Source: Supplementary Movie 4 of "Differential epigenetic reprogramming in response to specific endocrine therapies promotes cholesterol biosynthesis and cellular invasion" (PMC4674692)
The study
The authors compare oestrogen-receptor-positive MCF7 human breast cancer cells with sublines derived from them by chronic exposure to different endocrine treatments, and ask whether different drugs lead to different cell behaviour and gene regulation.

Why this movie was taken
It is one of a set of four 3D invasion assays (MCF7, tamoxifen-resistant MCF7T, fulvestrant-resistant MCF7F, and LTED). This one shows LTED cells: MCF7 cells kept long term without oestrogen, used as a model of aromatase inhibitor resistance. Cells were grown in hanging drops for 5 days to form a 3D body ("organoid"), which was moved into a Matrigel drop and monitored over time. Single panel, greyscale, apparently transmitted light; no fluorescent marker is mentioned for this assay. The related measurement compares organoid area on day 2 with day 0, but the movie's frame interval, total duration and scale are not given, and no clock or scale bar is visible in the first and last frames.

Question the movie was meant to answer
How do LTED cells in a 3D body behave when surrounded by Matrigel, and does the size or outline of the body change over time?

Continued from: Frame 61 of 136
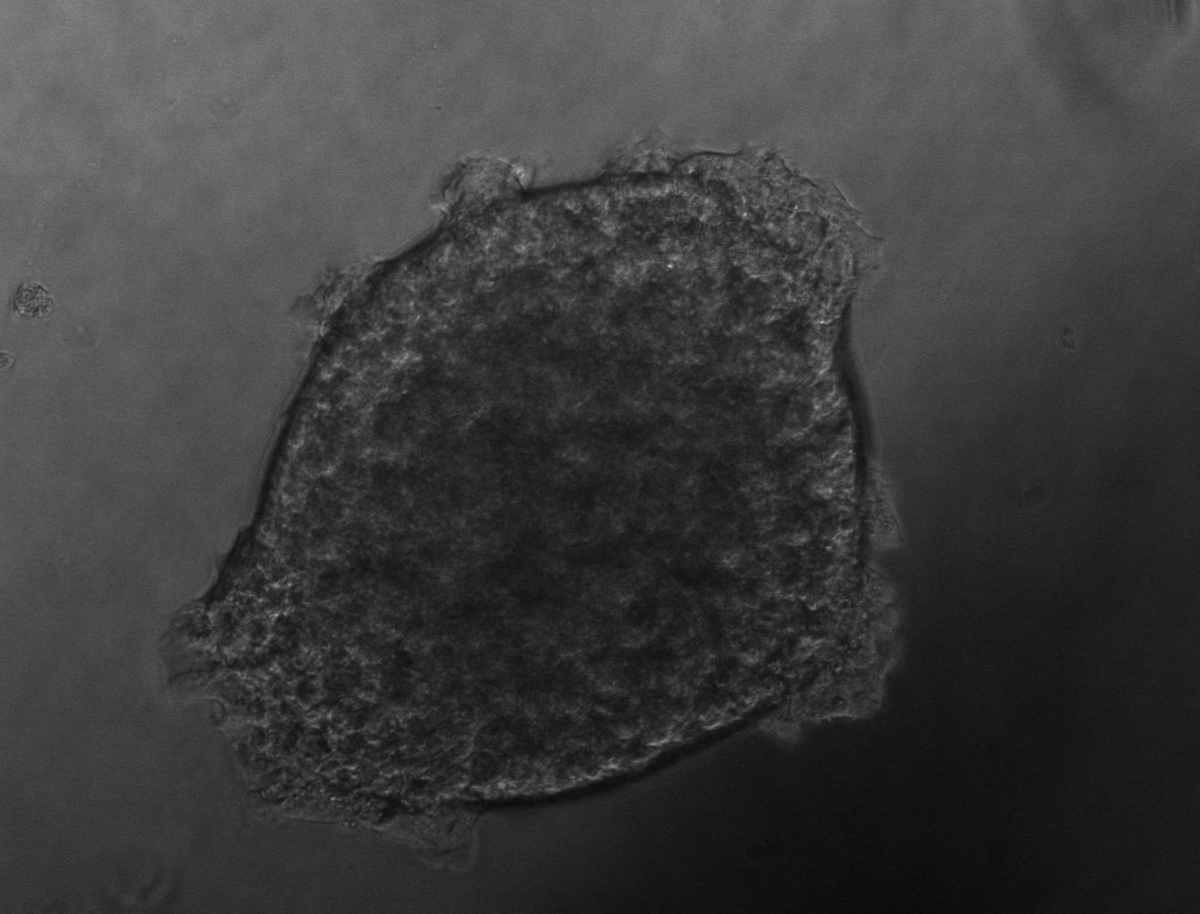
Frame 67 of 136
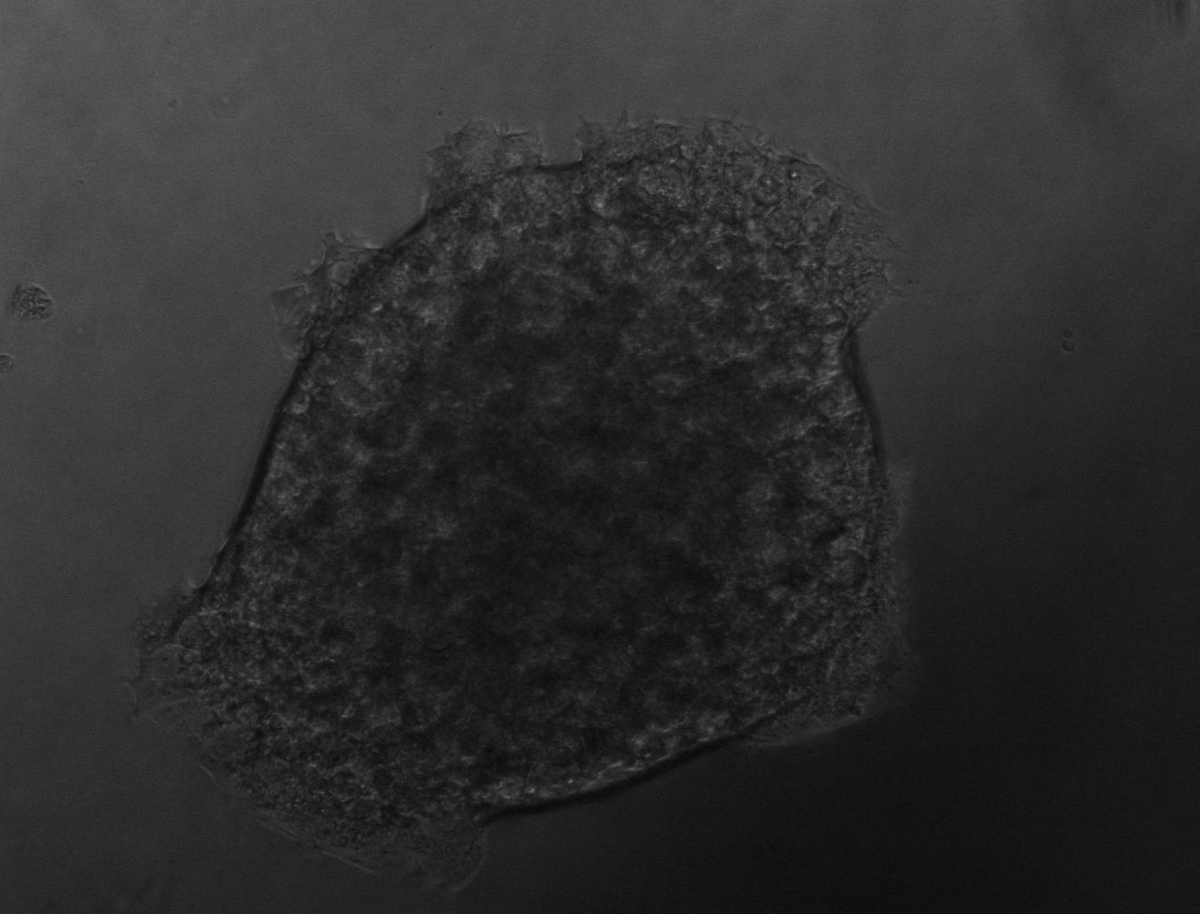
LTED outgrowths are now joining along the surface, so separate sites are becoming continuous invasive fronts. The fringe spreads sideways and absorbs a neighbouring patch, and granular tissue replaces much of the dark, smooth rim behind it. At the third site, the gap between the sheet and the patch above it closes. The older lobe's front advances too, while the dome and the patch facing the distant loose cells widen.

Several margins carry fine spikes, probably filopodia-like protrusions gripping Matrigel, or fibres left as edges retract. The third site's edge repeatedly changes shape with little net advance, as expected if protrusion and retraction alternate, though dimming and focus hide its thinnest parts.

The smooth flanks between sites shorten, and some bow slightly outward, so core flow or proliferation may contribute. The large loose cell facing the long flank is almost still, but smaller outlying bodies on that side keep edging away from the advancing tissue at about their earlier pace, and those beyond the opposite flank stay put. Local outward pushing of the gel probably continues near the older lobe, with no sign of inward traction. No cells visibly detach.

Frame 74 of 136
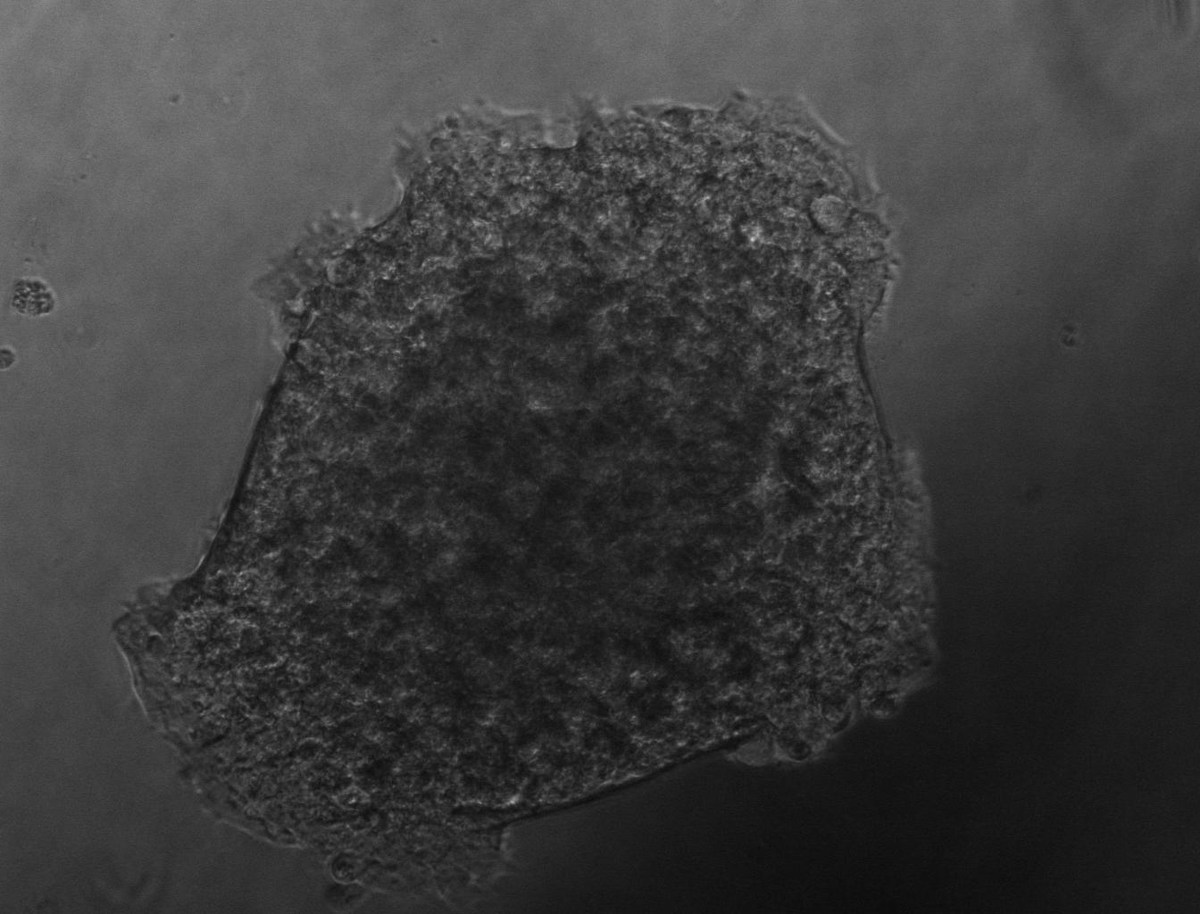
LTED cells are now filling in behind their thin leading edges, turning outgrowths attached to the rim into part of the main body. The dark, smooth rim behind the dome and the patch facing the distant loose cells progressively breaks up into granular tissue. Followers probably move through the old boundary as junctions rearrange, although sharper focus partway through exaggerates the change.

The fringe, third site and older lobe also advance modestly. Concave, smooth edges now hang between some projections, most clearly between dome and patch. They probably reflect contractile actomyosin cables stretched between anchored cells, as in other epithelia, and the remaining straight flanks may be the same thing on a larger scale.

A large rounded profile inside the fringe persists over several frames; it could be a dividing cell, a swollen dying cell or a vacuole, and no division is visible. Outlying cells barely move, so there is still no sign of long-range traction. Rounded cells edge the older lobe and third site, but none clearly detaches.

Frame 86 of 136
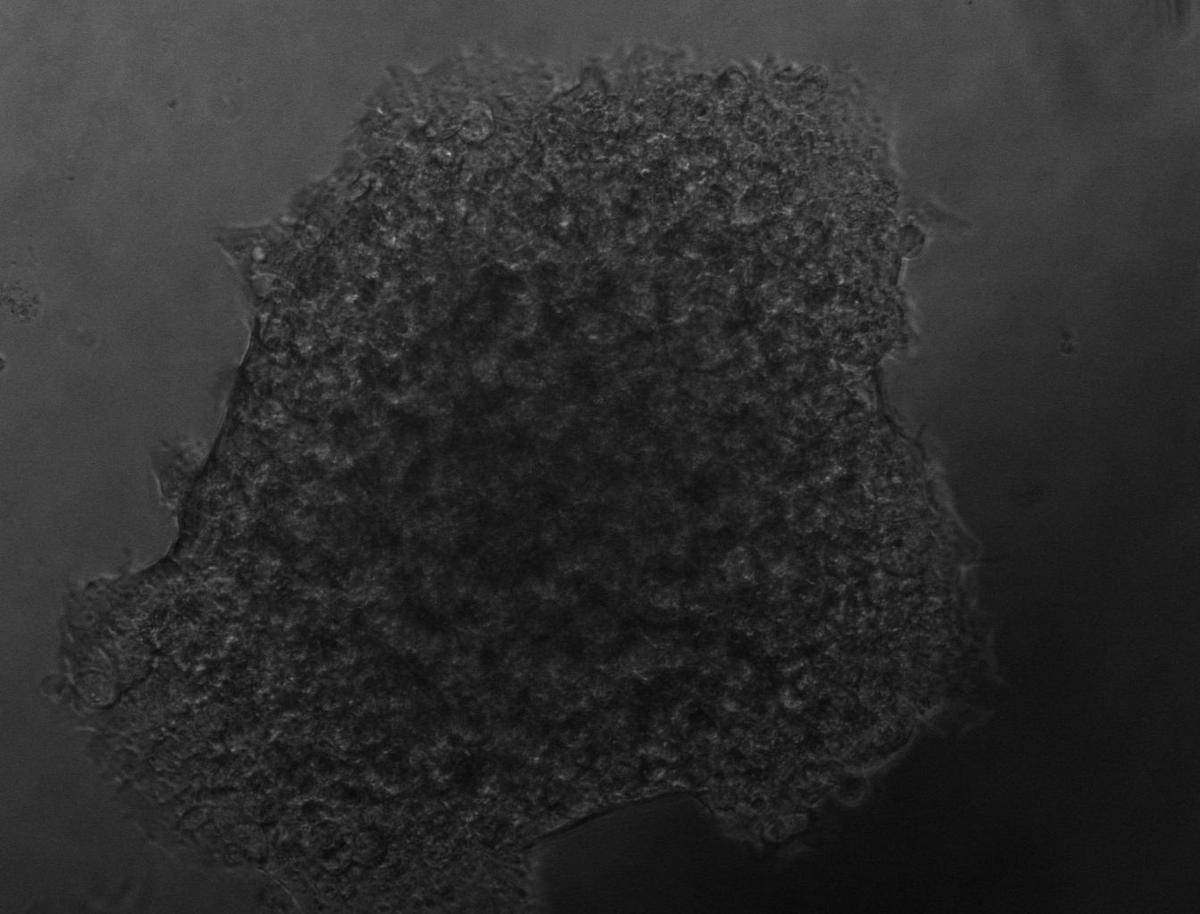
The LTED cells are closing the gaps between outgrowths, so most of the surface now advances as a collective front. The concave edge between dome and patch is overtaken early, and that whole margin then moves outward together. If it was a contractile cable, it slowed spreading there without preventing it. The smooth rims on either side of the third site shorten as neighbouring outgrowths encroach, and a small new outgrowth starts on the long flank facing the distant loose cells.

Pointed projections extend from the patch, the fringe and the third site; the one at the third site has become less prominent by the end. They are probably leader cells pulling on Matrigel, with followers still joined behind.

That same flank shifts outward bodily, and the distant loose cells beyond it drift gradually away while the one opposite hardly moves. This fits local pushing of the gel, from proliferation or core flow, alongside leading-edge crawling. The older lobe is leaving the field, and no cells clearly detach.

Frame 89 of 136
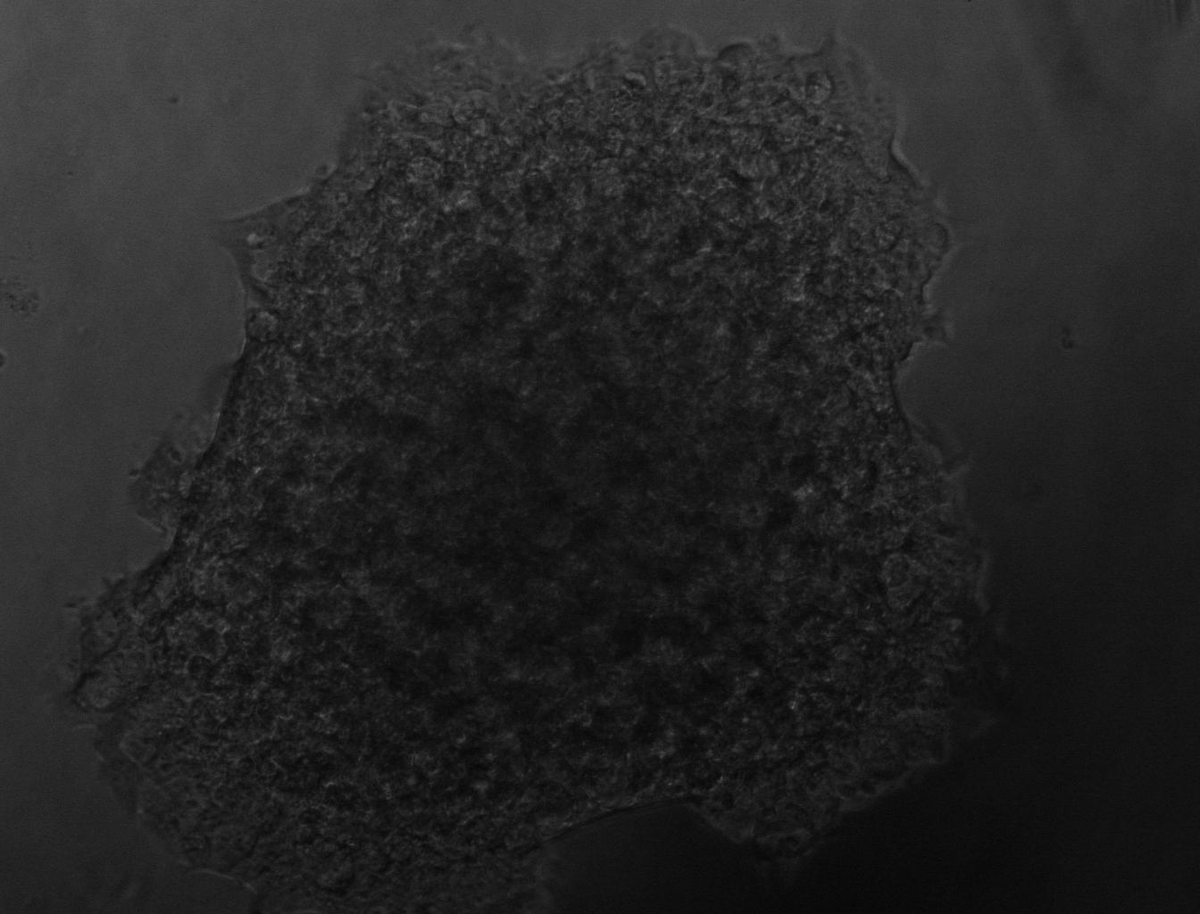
LTED cells are turning thin protrusions into occupied tissue, most clearly at the fringe. Its pointed projection fades as the image dims but stays faintly visible at about the same reach, while the broader margin behind it moves out into most of the space up to its tip. A rounded cell at that edge is carried outward, stands proud of the rim for a frame or two, and ends up flush with the front, still attached. The protrusion thus seems to hold its grip on the Matrigel while followers fill in behind it, rather than retracting first.

The small outgrowth on the flank facing the distant loose cells broadens into a sheet, shortening the smooth rim beside it. Tissue also fills in along the lower edge of the third site, where another rounded cell loses its distinct outline.

The smooth arc between the third site and the older lobe shortens slightly but persists, consistent with tension between anchored groups. Outlying cells hardly move, so these local advances do not need long-range pushing or pulling of the gel. Dimming hides some edges, but no cell clearly detaches.

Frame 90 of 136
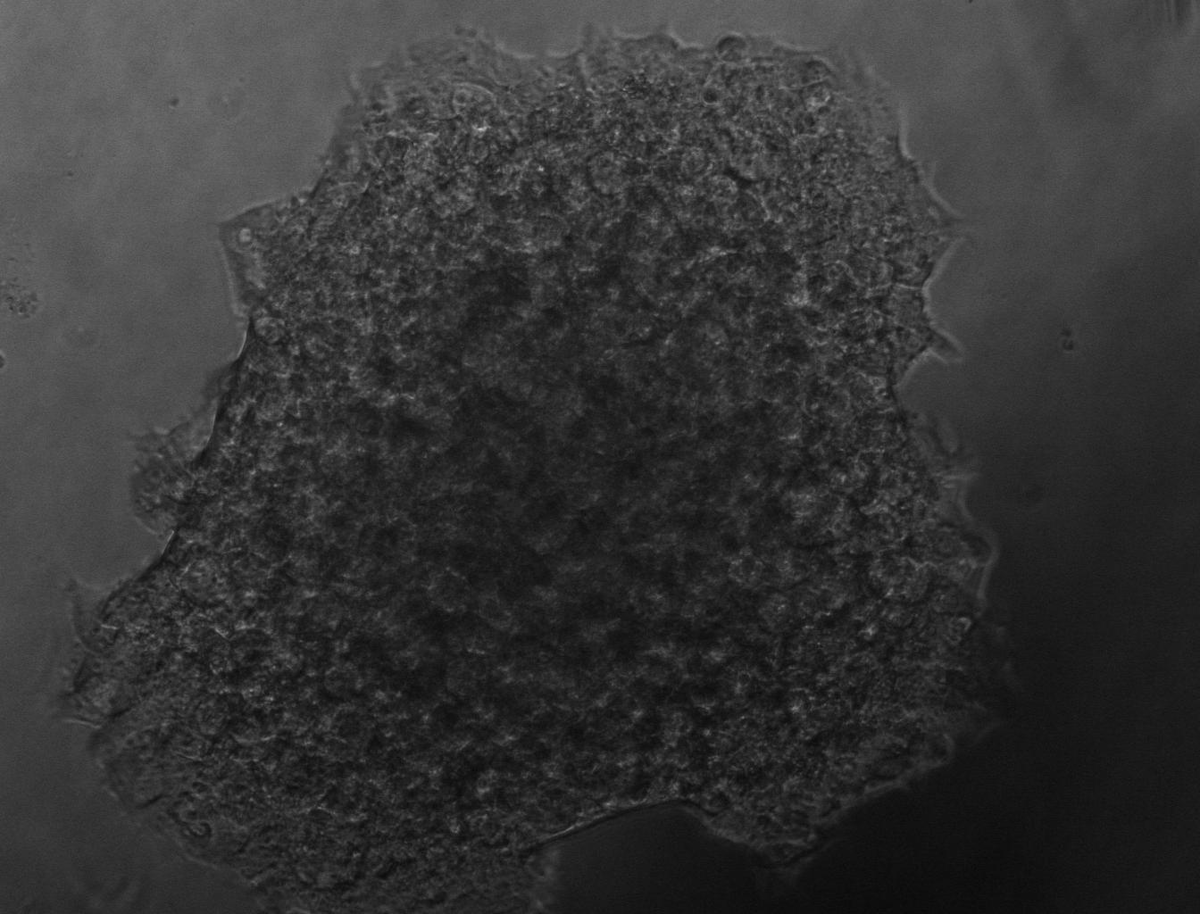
The LTED cells are filling in the flanks of an existing protrusion rather than lengthening it. On the flank facing the distant loose cells, the pointed projection keeps its tip in place while the hollow edge beneath it moves out into a straighter, thin web. The cells have probably spread a lamellipodium-like sheet between two anchored points, with tension keeping its edge taut. A small rounded body inside stays put, so the sheet seems to have advanced around it.

The outgrowth further along this flank does not extend, and the dark, smooth rim between the two persists. Advance therefore remains local, and neither core swelling nor proliferation is needed to explain it over one step. Outlying cells stay still.

Spiky, scalloped margins on the opposite flank look sharper, but brightness and focus changed, so I cannot call that new protrusion. No cell clearly detaches.

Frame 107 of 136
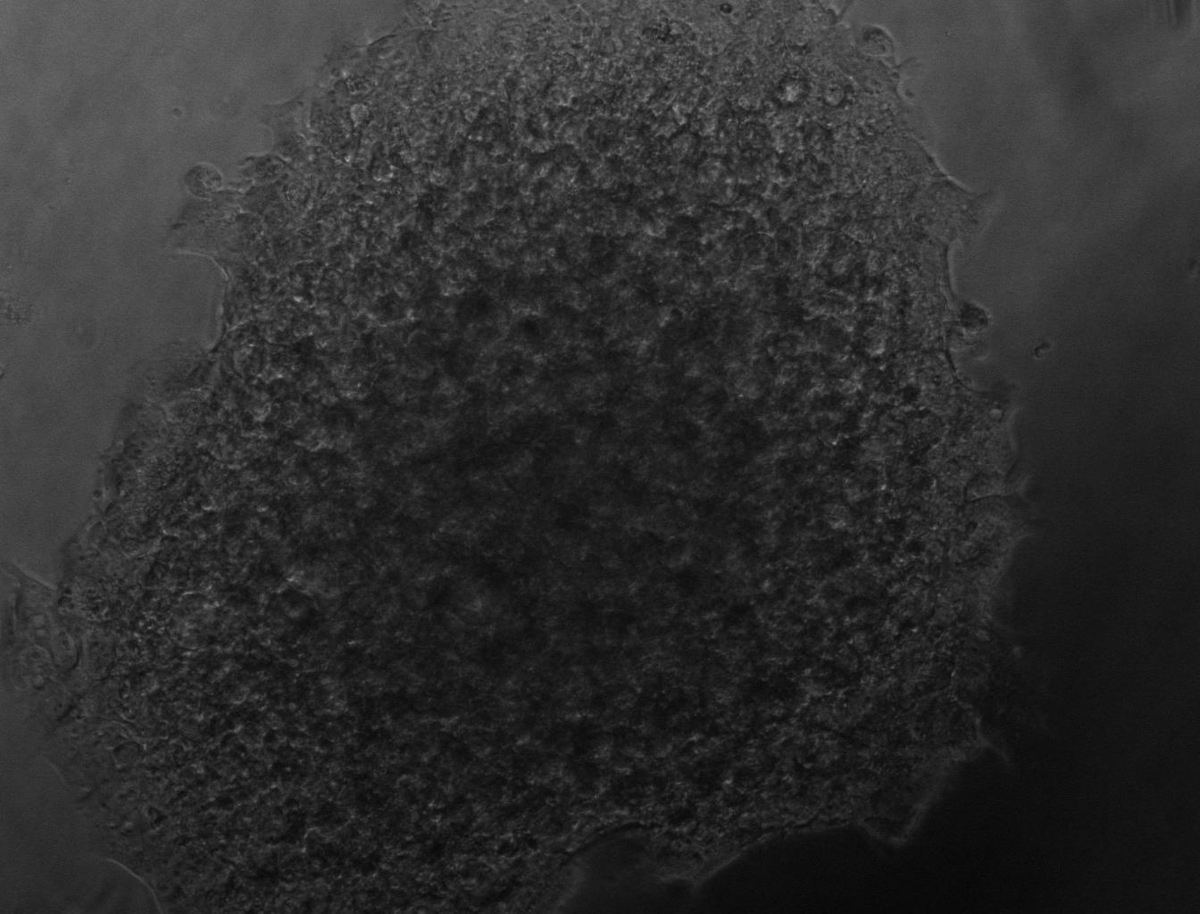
The LTED cells have gone from separate outgrowths to an almost continuous invasive front, and the body keeps enlarging. Granular tissue progressively overruns the dark, smooth rim on the flank facing the distant loose cells, fills notches on the opposite flank, and crowds the arc between the third site and the older lobe into a short remnant. The end opposite the older lobe now leaves the field too, so total area is underestimated.

The taut web I described was transient. A rounded cell appears at its site, is carried out on a narrow stalk, then draws back slightly while thin tissue spreads beside and behind it and a new pointed projection forms below. That cell is probably weakly spread but still tethered by junctions, though it could be dividing or dying. Repeated protrusion and partial retraction thus precede filling-in.

The loose cell beyond the opposite flank shifts toward the body late on, perhaps through gel traction or its own migration. No clear detachment is visible.

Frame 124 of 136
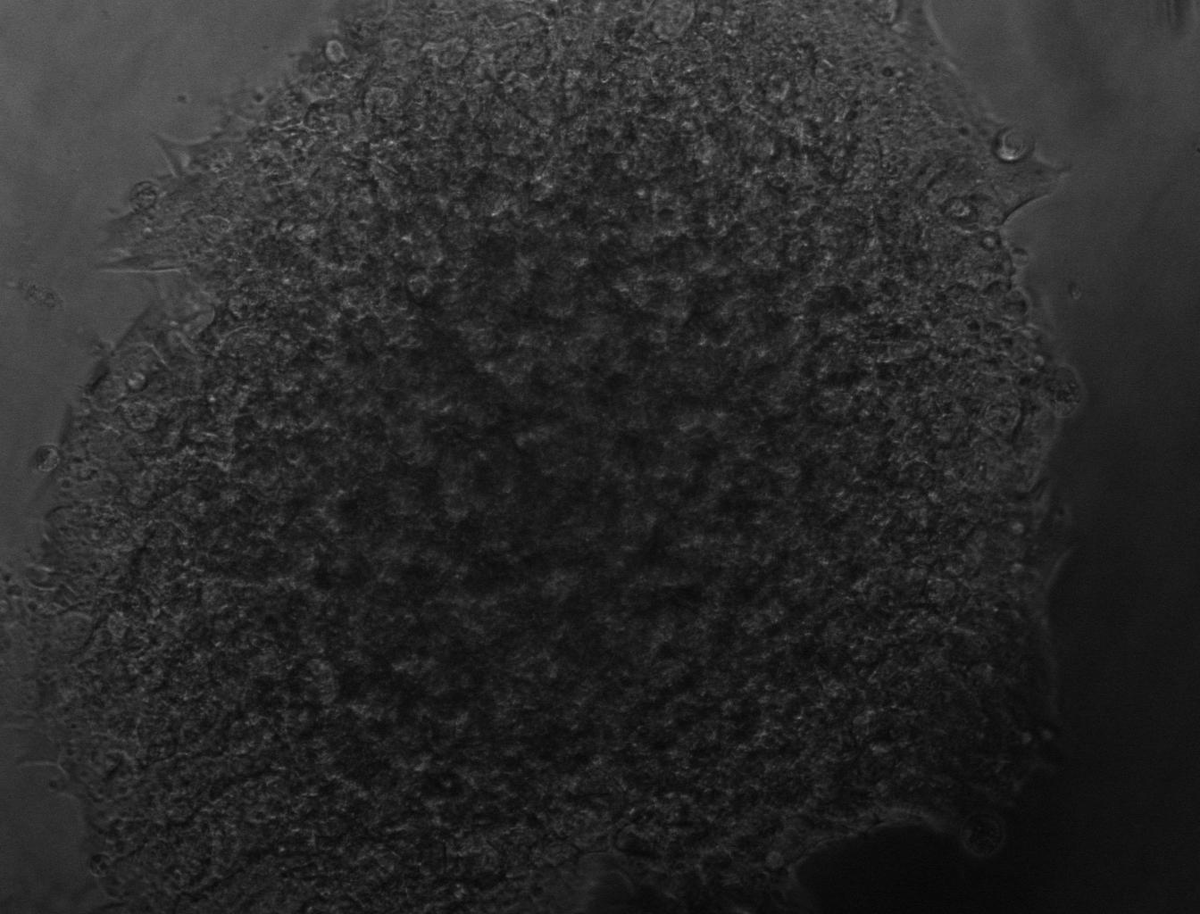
The LTED cells keep expanding collectively, and around the outgrowth facing the distant loose cells they probably draw the Matrigel inward. Both visible flanks advance, and this outgrowth becomes a broad, translucent sheet with several spikes. Its tip moves quickly at first, then slowly, as tissue behind narrows the concave notch below. Leader cells probably grip the gel through integrins while followers fill in, although proliferation may add volume.

In front of the outgrowth, the loose cluster and a smaller rounded cell below it both shift toward the body, the cluster by about 5% of the body's starting length. Neighbours moving together suggest local gel traction, which earlier intervals lacked on this side. Beyond the opposite flank, a cell that has come in from outside the field travels about four times as far toward the body. A loose pair nearer the margin stays in place until the tissue reaches it, although traction should move nearer bodies more, so the newcomer is probably crawling.

More rounded cells stud the margin. The one formerly on a stalk persists and is nearly flush with the advancing sheet by the end; a larger one below it appears and then vanishes. They may be weakly attached, dividing or dying. Another briefly looks separate but next appears at the rim, so lasting detachment remains unproven.

